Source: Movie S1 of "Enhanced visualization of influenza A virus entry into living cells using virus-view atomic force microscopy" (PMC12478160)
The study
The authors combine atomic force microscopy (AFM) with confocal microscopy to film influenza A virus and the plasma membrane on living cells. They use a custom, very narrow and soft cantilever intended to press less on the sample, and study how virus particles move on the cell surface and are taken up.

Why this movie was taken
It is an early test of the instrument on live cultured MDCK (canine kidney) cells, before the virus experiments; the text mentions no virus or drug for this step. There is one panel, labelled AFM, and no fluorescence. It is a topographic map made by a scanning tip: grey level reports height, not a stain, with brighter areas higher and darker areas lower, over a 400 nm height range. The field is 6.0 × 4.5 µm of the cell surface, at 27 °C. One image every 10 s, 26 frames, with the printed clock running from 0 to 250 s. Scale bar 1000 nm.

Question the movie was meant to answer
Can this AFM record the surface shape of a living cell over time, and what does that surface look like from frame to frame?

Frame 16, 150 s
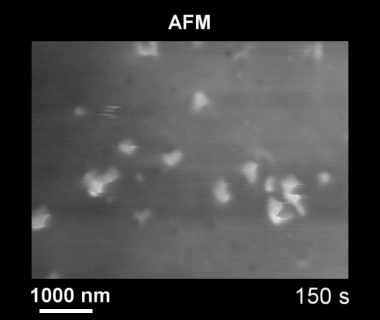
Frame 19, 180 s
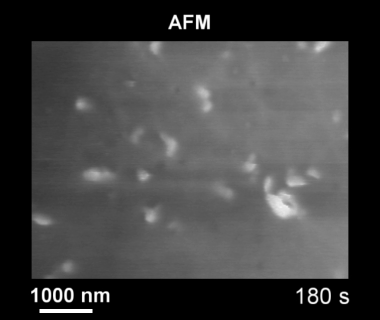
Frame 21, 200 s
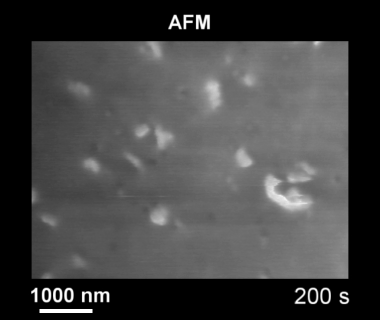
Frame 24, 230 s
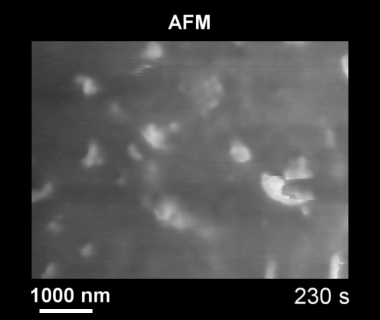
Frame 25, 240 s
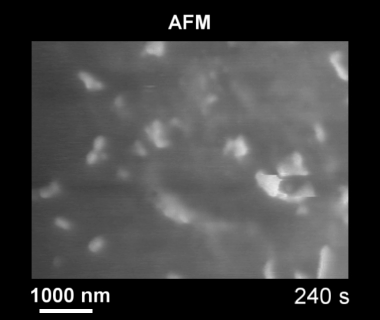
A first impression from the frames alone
A long-lived ruffle repeatedly curls into a ring and reopens without sealing. Seen: fingers bridge around a small hollow at 140 s, partly open at 150 s, form a thick ring by 180 s, open to a crescent about 1 µm long by 200 s, narrow the hollow by 220–230 s, reopen at 240 s and nearly close again at 250 s. The structure stays tall for more than 100 s while many neighbours change or vanish in 10–30 s. Established: actin cups can close for macropinocytosis or fail and reopen. Inference: it may be an abortive macropinocytic cup held by a lasting actin organiser, one side always thick and the other repeatedly lost. A cluster of microvilli leaning on each other under the tip remains possible, since its edges are streaked.

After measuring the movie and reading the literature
A cell-surface fold curls but rarely closes
On one living kidney cell, one tall fold of the surface forms a closed ring in 4 of 12 frames and is open in the other 8, which resembles known cups that fail to close, but the scanning tip distorts the edges that decide open or closed and the movie probably skips images.

The cause cannot be tested here: the fold carries no label, cargo or inhibitor, and the scan was not rotated. What can be checked is its shape, in one fold on one cell.

The fold is real and long-lived. From frame 15 it stands 171-215 nm above its surroundings and is about 1 µm across. Its overlap chains last 19 frames against a median of 3.5, although one other structure lasts as long. A test for a hollow with a complete rim finds a ring in 4 of 12 frames: 15, 17, 19 and 26. Frames 15 and 26 survive every setting tried; 17 and 19 fail some stricter ones, and frame 22 is added by the loosest. The fold stays open through frames 20-25 at the main setting. The last ring surrounds a different, larger hollow half a micrometre away. So the fold curls more than once, but this is not one cup cycling.

Two problems limit the biology. The mouth is bordered by flat scan-line edges with jumps of 63-111 nm in 12 of 12 frames, as a soft wall pushed by the tip would give. The curved outer wall is unlikely to arise this way; individual openings may. Also, images appear to be missing. Change per frame follows a five-frame rhythm, with some overlap, absent in the other four movies, and two appendix panels seem to fall between movie frames. If five of every eight 10 s images were kept, frames 15-26 span 180 s, not 110 s (inference). Brief closures could be missed, so failure to seal is not shown.

The simplest account is an ordinary actin-rich ruffle. Other MDCK protrusions follow Lifeact and ruffling falls after EIPA (S8). That fits macropinocytosis without showing that this fold was a cup.

At the main setting no ring appears in four other movies, but looser settings give up to 7 frames in S2, not inspected. The paper shows the crescent in Fig. 1C without comment. Abortive cup closure is known in Dictyostelium, ruffle collision and failed sealing in macrophages, and AFM of ruffles and cycling pits in live cells. What is left is one ambiguous AFM example. Labelled actin with dextran, a rotated scan and the full recording would decide it.

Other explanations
1. Abortive macropinocytic cup (first reader), about 15%. For: curling, raised rim, open in most frames, EIPA-sensitive protrusions in the same cell line. Against: recorded hollows only 27-55 nm deep, and the late ring is a different hollow. Untested: cargo, PIP3, sealing between frames.
2. Opening and closing made by the tip, about 15%. For: row-to-row jumps up to 111 nm in 12 of 12 frames. Against: the curved outer wall persists over frames 20-25. Untested: scan rotation, second force.
3. Cluster of microvilli or small protrusions leaning together, about 10%. For: separate bodies in frames 12-14, joined at 15, split again at 16. Against: one body of 0.32-0.55 µm2 in frames 17-26. Untested: actin bundles.
A lasting actin organiser is untested; long life alone does not show one.

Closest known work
Nearest, PMC7614961 (opened, passages read): Dictyostelium cups can fail, including abortive closure in which the cup constricts but does not close. Same kind of event; differs in organism, labels and light-sheet imaging.
PMC8355319 (opened, passages read): macropinosomes form mostly by collision of adjacent ruffles; with PI3K inhibited, ruffles appear to close and then retract. Differs in macrophages and drug.
PMC4348644 (opened, passages read): high-speed AFM of live COS-7, HeLa and neurons shows ruffles, and pits cycling open and closed at the same area. Those are pits, not ruffle-built rings.
PMC5054848 (search result only): AFM of microvilli on live cells. PMC5953504 (search result only): AFM of clathrin pits on live cells.
Left as new: at most one unlabelled AFM example on an MDCK cell. The paper's reference 41 (A549 ruffling) was not identified or opened and may be closer.

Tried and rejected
Alternating up-down slow scan as the cause of rings at 15, 17, 19: top and bottom bands mostly do not change in opposite phase, and frames 21, 23, 25 are open while 26 is closed.
Drift: phase correlation returned zero for all pairs, but fixed frame and captions may lock it, so it does not exclude drift.
Saturation: group maximum 246, below 255.
First ring scan counted caption letters in S8; redone with corrected panels.
Edge-jump counts in S2, S3 and S4 are contaminated by arrowheads and not used; S8 before EIPA shows the same across-row bias (1221 against 1), so streaking is not special to this fold.
My first draft called long life not special. Corrected: within this movie the fold is among the three longest chains (19 frames) of 50, though S3 and S8 also have long chains, 21 and 74 frames.

